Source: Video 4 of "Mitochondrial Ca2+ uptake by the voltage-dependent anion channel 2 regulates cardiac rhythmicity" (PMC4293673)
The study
The authors work on how calcium handling in heart muscle cells relates to the rhythm of the embryonic heart. They use zebrafish embryos, including the mutant tremblor, which lacks a heart-specific sodium-calcium exchanger (NCX1h) and so has a defect in removing calcium from heart cells. They add small synthetic compounds to the water of the embryos and examine the heart; one of these compounds is called efsevin.

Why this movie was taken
It belongs to a set of four movies of hearts at 2 days post fertilization (untreated wild type, untreated tremblor, tremblor with efsevin, wild type with efsevin). This one is the wild-type embryo treated with efsevin. It is a single panel of a live embryo in what appears to be transmitted light, with no fluorescent marker mentioned; the colours report nothing specific. The heart has an atrium and a ventricle. There are 330 frames of 960 by 540 pixels. No clock or scale bar is visible in the frames supplied, and the caption gives no frame interval, scale or dose for this movie.

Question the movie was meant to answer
How does the heart of a wild-type embryo move in the presence of efsevin, and does it differ from that of an untreated wild-type embryo?

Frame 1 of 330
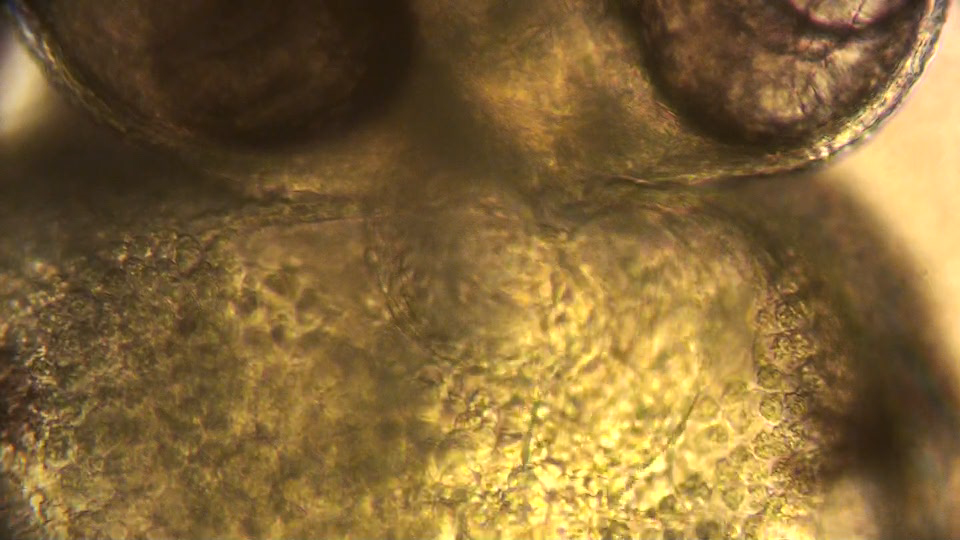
The heart of this 2-day embryo is a two-chambered pump lying between the eyes and the yolk. Its thin muscle wall is traced by a faint curved outline just below the head, probably the ventricle, with the atrium probably in the paler, rounded area beside it, partly masked by the textured yolk surface.

In zebrafish generally, pacemaker cells at the venous inflow start each beat. Excitation crosses the atrium, slows at the atrioventricular canal, then spreads through the ventricle, so the chambers contract in turn. In each cardiomyocyte, calcium enters through L-type channels, with some release from the sarcoplasmic reticulum, and triggers contraction. The cell relaxes as SERCA pumps calcium back into that store and NCX1h exports it in exchange for sodium. Without NCX1h, tremblor cardiomyocytes handle calcium abnormally and the heart fibrillates.

Efsevin is known to act through the mitochondrial channel VDAC2, increasing mitochondrial calcium uptake. This wild-type heart still has NCX1h, so the movie asks whether added mitochondrial buffering disturbs an already normal rhythm.

The heart is in place with part of its wall outlined, but one still cannot show whether either chamber is contracting or filling. Rhythm and coordination must be judged from the following frames.

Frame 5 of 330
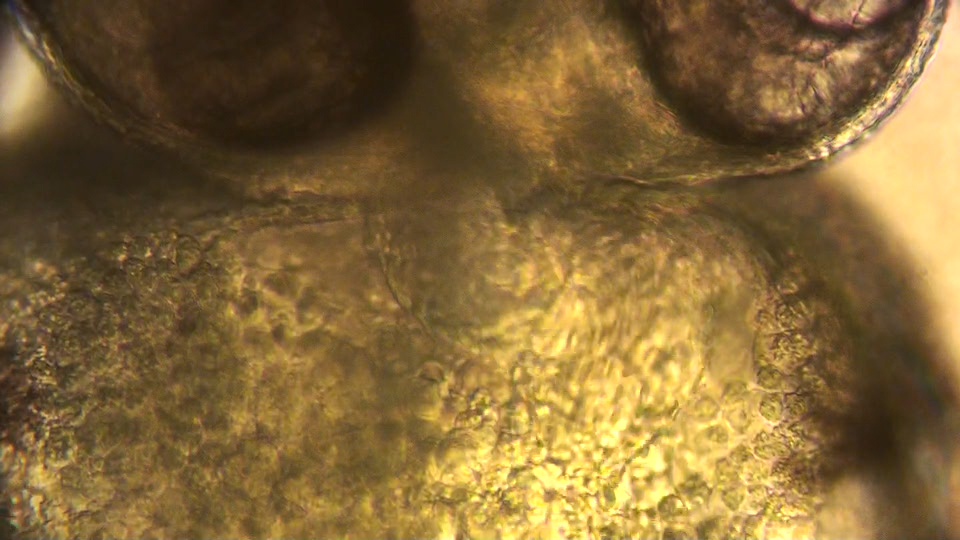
The heart is beating: within five frames the ventricle and the larger rounded chamber beside it, very probably the atrium, both change, while the eyes and surrounding yolk stay still, so the movement comes from the heart itself. The ventricle is contracting. Its wall facing the atrium draws back steadily toward the ventricle, and its far wall is pulled slightly inward. The far wall also goes from a thick, cellular band to a thinner line; a contracting wall would be expected to thicken, so tilt through the focal plane probably explains that.

The atrium is relaxing and starting to refill. Its wall on the ventricle's side moves outward, and its grainy contents draw into parallel streaks along the chamber's long axis by the third and fourth frames, probably blood cells moving too fast to be resolved singly, although folds in the thin wall are possible.

If so, calcium is raised in ventricular cells while atrial cells have cleared theirs. One partial cycle shows movement, but cannot yet establish a regular rhythm under efsevin.

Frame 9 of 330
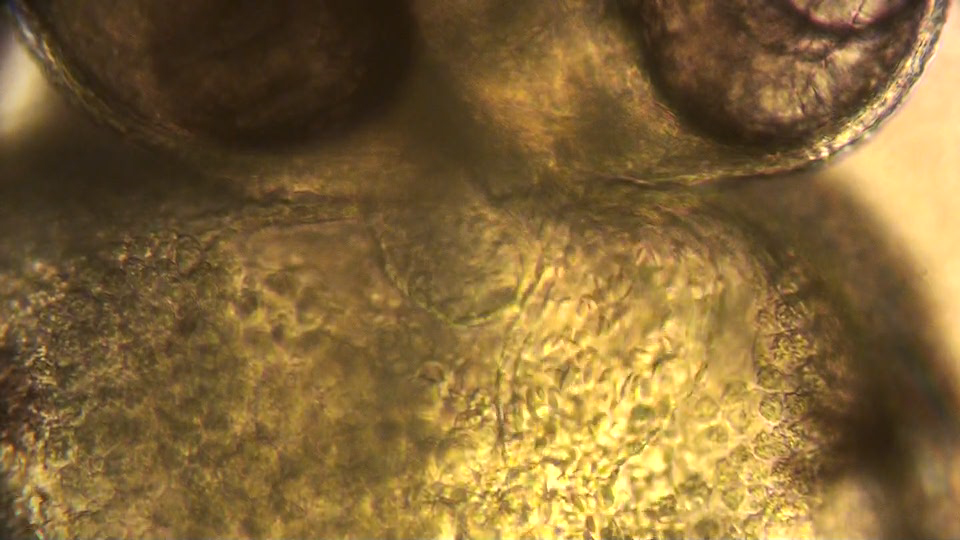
The atrium is nearly full, and its inflow is slowing. Streaked contents resolve into separate oval bodies, most likely primitive red blood cells, which travel away from the venous end and move less in each frame, so this is venous return rather than blood coming back from the ventricle. Both atrial side walls sharpen, and the one nearest the ventricle shifts outward, as expected if relaxed atrial muscle is being stretched as the chamber fills.

The ventricle goes on shortening until about frame 7, when its blurred free end becomes a compact, rounded pouch, then nearly holds that shape. It is near the end of contraction, though wall tilt could contribute to the change in outline. Atrial filling against a contracted ventricle means the chambers are out of phase, probably with atrial cells low in calcium and ventricular cells just past their peak. That fits coordinated beating under efsevin, but repeat cycles are needed to judge rhythm.

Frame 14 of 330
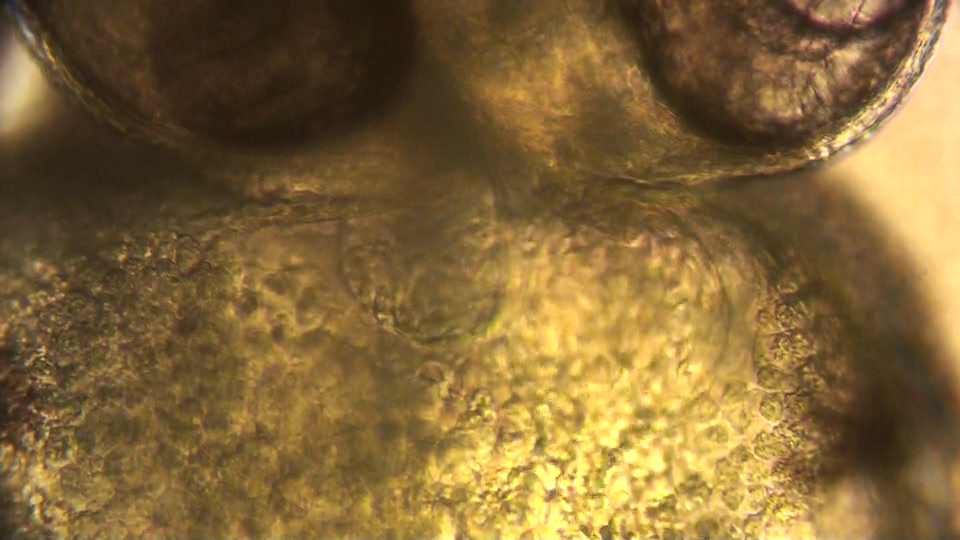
The atrium has begun to contract while the ventricle is still small. Atrial blood cells are slowest at about frame 9, then speed up again away from the venous end, already faster by frames 11 to 12. In frames 12 to 13 the wall facing the ventricle bends into the atrium and breaks up, and by frame 14 the cells smear into a blur, as expected when fast motion spreads them within one exposure. Pacemaker excitation has probably crossed the atrium, with L-type calcium entry triggering shortening.

The ventricle changes too: from about frame 10 its far wall swings away from the atrium, and an outer contour separates from an inner oval, probably the outer muscle surface and the lumen's edge. The inner oval shifts but hardly enlarges, so the chamber has not clearly filled. The outward swing may be early relaxation of ventricular muscle as SERCA and NCX1h lower its calcium, or displacement of the chamber by the moving heart. The alternation supports atrioventricular coordination under efsevin; regularity still needs the next cycle.

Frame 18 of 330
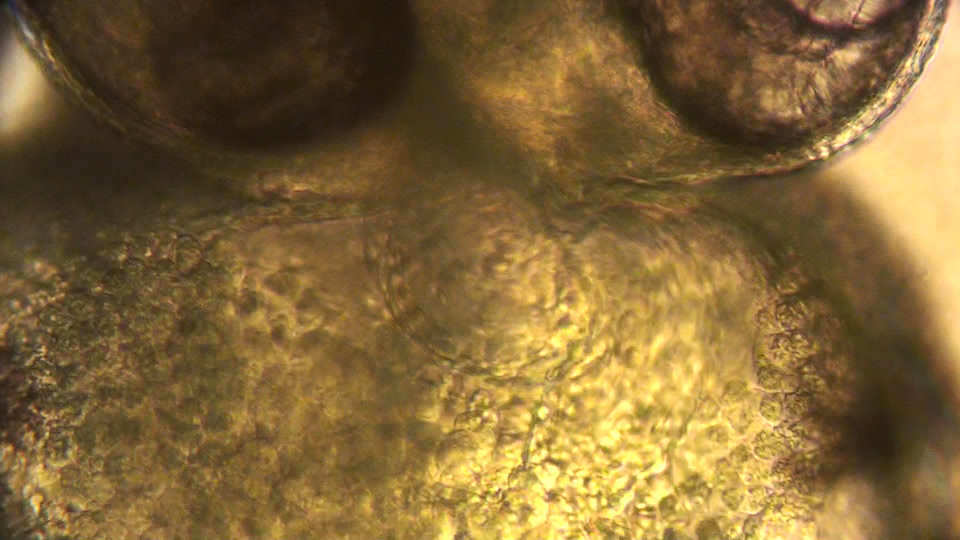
The atrium empties into the ventricle, and this time the transfer is visible. In frame 15 the blood cells near the junction between the chambers smear into streaks running from atrium to ventricle, as expected for fast flow through the atrioventricular canal. The ventricle then balloons: by frame 17 its wall bulges toward the atrium and yolk as a broad double contour around grainy contents, probably blood cells. Atrial muscle is contracting meanwhile: the atrial wall on the ventricle's side swings into the chamber, and the outer margin near the head also moves in by frame 17. The outer wall beside the yolk shifts away instead, so the atrium is partly displaced as well as squeezed.

Expansion is fast through frame 17, then stops. In frame 18 the ventricle is still large, but its wall facing the atrium is just starting to draw back, so the impulse has probably now reached ventricular cells after its delay at the canal. Renewed blurring in the atrium may be early relaxation or refilling. Atrioventricular coupling therefore looks intact under efsevin, although regularity remains untested.

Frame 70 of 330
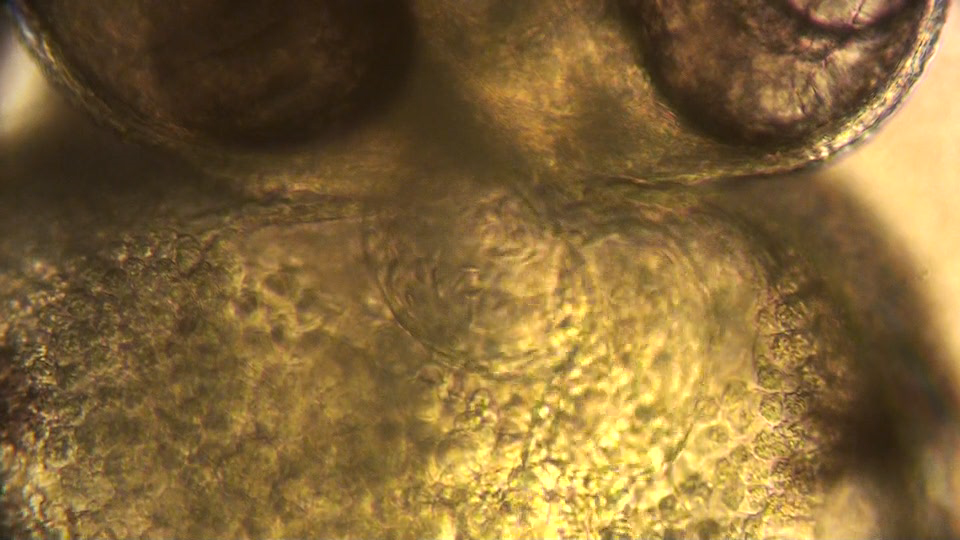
The heart completes another ordered beat and returns to much the same state as in the earlier beat. From frame 53 the distended ventricle shortens quickly to about frame 59, then holds as a compact pouch through frame 64. Meanwhile the atrium fills: its side walls sharpen and stand apart, and streaking blood cells resolve into slow ovals. The shrinking ventricle may help draw the atrium open. Atrial contraction follows at about frame 66, blood smears across the canal by frame 68, and by frame 70 the ventricle is ballooned again. Most ventricular filling therefore comes with this atrial push.

One cycle takes about 17 frames, and blood transfer at frames 15 and 68 fits three equal beats between them. Ventricular cells probably clear calcium fully before each impulse, with NCX1h and SERCA working normally, so added mitochondrial uptake causes no visible fibrillation. A subtle change in rate would need the untreated wild type for comparison.

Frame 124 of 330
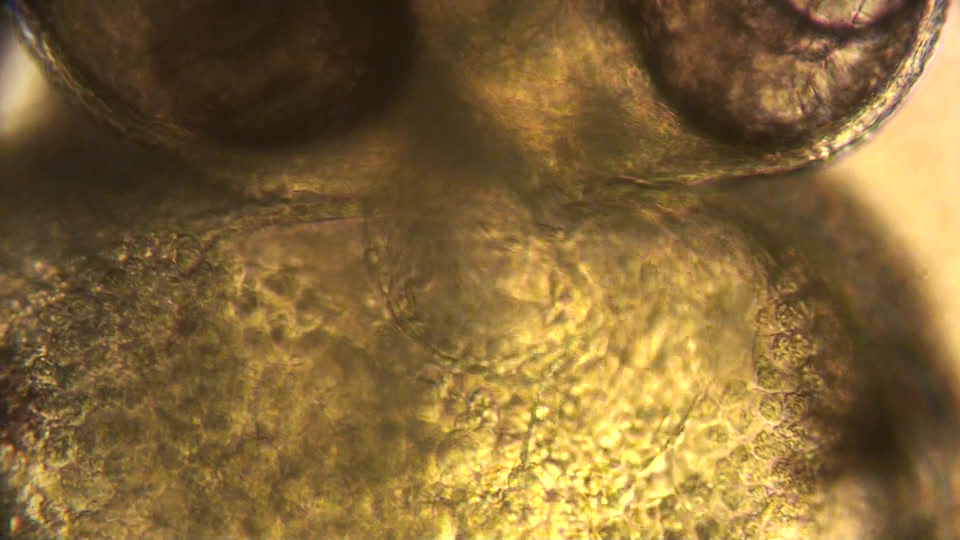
The heart is still beating in the same ordered sequence, and the rhythm is holding. Atrial blood smears across the canal again at about frame 120, 52 frames after the transfer at frame 68, which itself came 53 frames after the one at frame 15. Each gap fits three beats of about 17.5 frames, so pacemaker firing appears steady.

By frame 122 the ventricle has ballooned as it had at frame 70, so filling has not visibly weakened. At frame 124 its wall facing the atrium blurs and begins to draw in while the atrium refills, much as at frame 107. Atrial contraction starts around frame 118, so the ventricle follows some four to six frames later, consistent with slow conduction through the canal.

The band between the compact ventricle's inner contour and outer wall at frame 118 looks granular and cellular, so it is probably largely heart muscle thickened by shortening. Cardiac jelly, which separates endocardium from myocardium in the embryonic heart and is mostly gone from the ventricle's outer curvature by 72 hours (PMC8916774), may add to it. With NCX1h still exporting calcium, extra mitochondrial uptake probably leaves enough for each contraction.

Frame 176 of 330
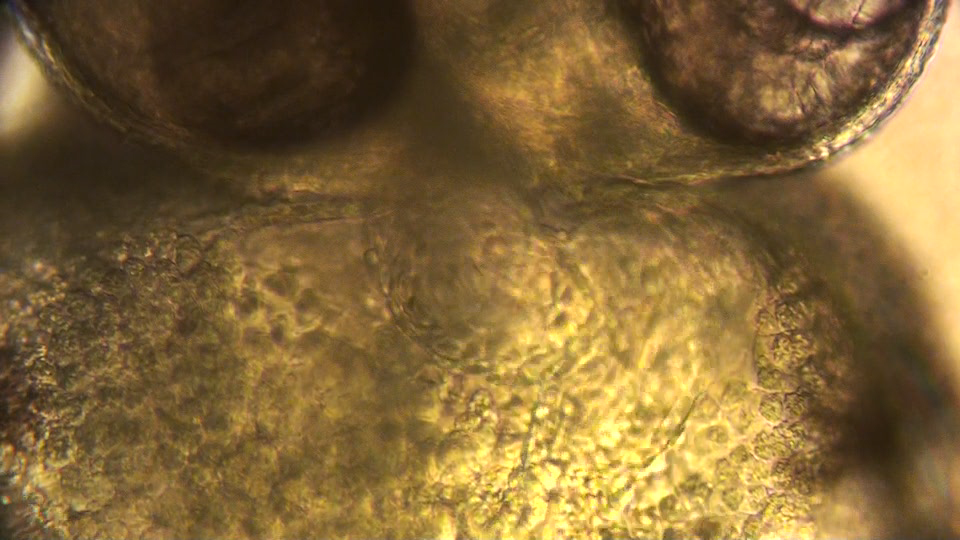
The heart keeps the same beat, with no sign of drift, skipped beats or fibrillation in the cycle shown. Atrial blood smears into the ventricle at about frame 172, 52 frames after the transfer at frame 120. Counting from frame 15, that fits nine beats of about 17.4 frames, although some beats were not seen.

Stroke also looks preserved. Ventricular muscle pulls the chamber in between frames 159 and 165, and the wall stays compact through frame 167 while atrial blood cells sharpen into separate ovals and rods as filling slows. The atrium empties between frames 170 and 172, the ventricle is distended by frame 174, and its wall is drawing in again at frame 176.

In tremblor, efsevin is thought to restore rhythm by letting mitochondria absorb stray calcium before it spreads between release sites. Here NCX1h probably leaves little stray calcium to absorb, so the paced, whole-cell rise still drives each contraction. Any fixed change in rate would require the untreated control.

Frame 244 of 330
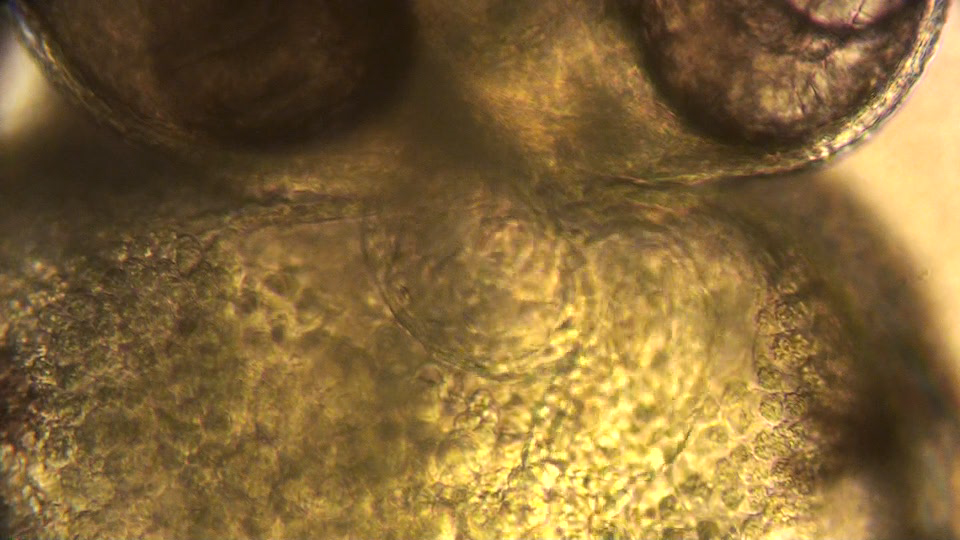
The heart keeps its ordered beat and shows no visible change in rhythm or filling since frame 176. Blood smears from atrium to ventricle at frame 242, 70 frames after the transfer at frame 172, which fits four more beats of about 17.5 frames. The ventricle is ballooned at frame 227 and again at 244, with a similar outline, so muscle is relaxing fully enough to accept each atrial push.

This cycle hints at how the atrium empties. At frame 240 its wall facing the ventricle bends inward and blurs nearer the venous end, while the part beside the canal still holds its contour; the smear at the canal follows. That suggests contraction sweeps from the pacemaker region toward the canal, as known in embryonic hearts, though wall tilt is possible.

A coordinated sweep needs neighbouring cells to release calcium in sequence, unlike the unsynchronised activity known in tremblor. Efsevin has evidently not broken that order in this wild-type heart.

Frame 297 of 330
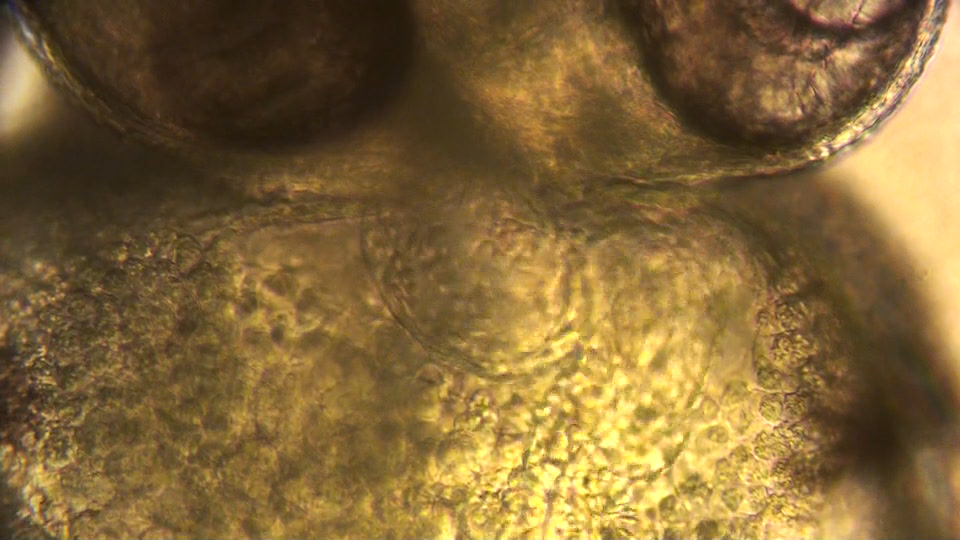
The heart is still beating in the same order and at the same pace. Atrial blood smears into the ventricle at frame 295, 53 frames after the transfer at frame 242. Counting from frame 15, that fits sixteen beats of about 17.5 frames. The ventricle reaches a similar distended outline at frames 280 and 297, so filling has not visibly declined.

The ventricle fills faster than it empties: its muscle draws in from about frame 282 to a compact pouch by 289, but the atrial push reopens it between frames 293 and 297. Atrial blood streaks at frame 284 as the ventricle shrinks. By frames 287 to 288 single cells can be followed away from the venous end, and they slow sharply by 289, so this later filling is venous inflow. The faster flow at the start of ventricular contraction is not resolved; some backflow then is possible, because flow reverses through the canal of normal embryos at this age, before valves form (PMC2773122).

Pacemaking, conduction and calcium clearance therefore probably remain intact with efsevin present.

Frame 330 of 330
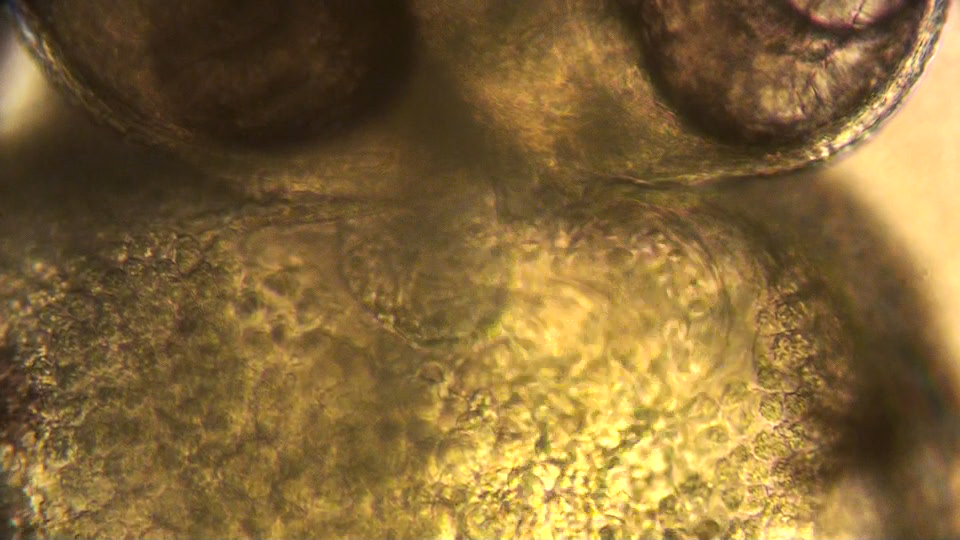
The heart completes one more ordered beat and ends the movie starting the next. Atrial blood smears into the ventricle at frame 313, 18 frames after the transfer at 295, and the ventricle is distended by 315. Ventricular muscle then shortens to a compact pouch by 324 while the atrium refills. Atrial blood streaks at 319 to 321, and from 321 to 324 the cells travel away from the venous end, slowing as they go, so the atrium is refilling from the veins; a brief earlier backflow through the canal cannot be excluded.

At frame 330 the atrial wall facing the ventricle loses its contour and blood blurs beside the canal while the ventricle is still small, so atrial contraction is under way on schedule, about eighteen beats after frame 15.

Efsevin therefore causes no visible fibrillation or atrioventricular block in this heart. Pacemaking and NCX1h-supported calcium clearance probably tolerate extra mitochondrial uptake, but calcium itself is not seen, and modest changes in rate or force need the untreated wild type.

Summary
Pacemaker excitation, not visible here, drives the atrium first and then, after conduction through the atrioventricular canal, the ventricle. Calcium rises to shorten each cardiomyocyte; SERCA and NCX1h then remove it so the chamber can refill. The movie shows this sequence repeating. The ventricle shortens while the atrium refills in frames 1 to 7, and the ventricle is compact and the atrium full at about frame 9. Atrial blood smears through the canal at frame 15, and the ventricle is ballooned by frame 17. Similar transfers appear at frames 68, 120, 172, 242, 295 and 313, and the next atrial contraction is under way at frame 330.

Followed through every frame, blood blurs at the canal nineteen times from frame 15 to frame 330, each 17 to 18 frames after the last (mean 17.5), with no gap or doubled beat. Most ventricular filling follows the atrial push.

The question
The wild-type heart exposed to efsevin beats rhythmically, with the atrium and ventricle alternating one to one. Frames 9 to 18 show the sequence, frames 70 and 244 show nearly the same distended ventricle, and frames 14 and 330 match at the opposite phase. There is no visible fibrillation, pause or block.

The untreated wild type of the same set shows the same order and one cycle per 17.8 frames, against 17.5 here. If both were recorded at the same frame interval, which is not stated, the rates differ by under 2%. The efsevin-treated tremblor of the set takes about 67 frames per beat, so a large slowing would have been obvious. The two wild-type hearts therefore do not visibly differ in rhythm, sequence or, probably, rate. This is one embryo per condition: a small change in rate or force cannot be excluded, nor does the movie show that efsevin reached its target.

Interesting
1. The ventricle stays compact for roughly half the cycle, then fills abruptly with atrial contraction (frames 7 to 17, 60 to 70). The untreated heart does much the same, so efsevin is not needed to explain it. Early filling may be limited by slow relaxation or a stiff wall. I am fairly sure of the timing, not the cause. Fast imaging of ventricular calcium and volume would test it.

2. The ventricle's far wall is drawn in during contraction, then swings outward from about frame 9 to 14, by roughly a fifth of the full chamber's width, and returns when atrial blood arrives. A smaller swing occurs in the untreated heart. It comes after most atrial refilling, so it cannot be what opens the atrium. The earlier retreat of the ventricular wall at the canal does coincide with refilling, and the atrium's wall beside the yolk shifts the same way, so the contracting ventricle may drag the atrium toward it. The movements are clear; suction is speculative and tilt could contribute. Three-dimensional imaging, with ventricular contraction selectively blocked, would test it.

3. The compact ventricle has separate inner and outer contours (frames 14, 118) around a granular, cellular-looking band, also seen in the untreated heart. It is probably thickened muscle, perhaps with cardiac jelly, which could help narrow the lumen. I am unsure of the proportions. Labelling endocardium and myocardium, then digesting hyaluronan, would test this.

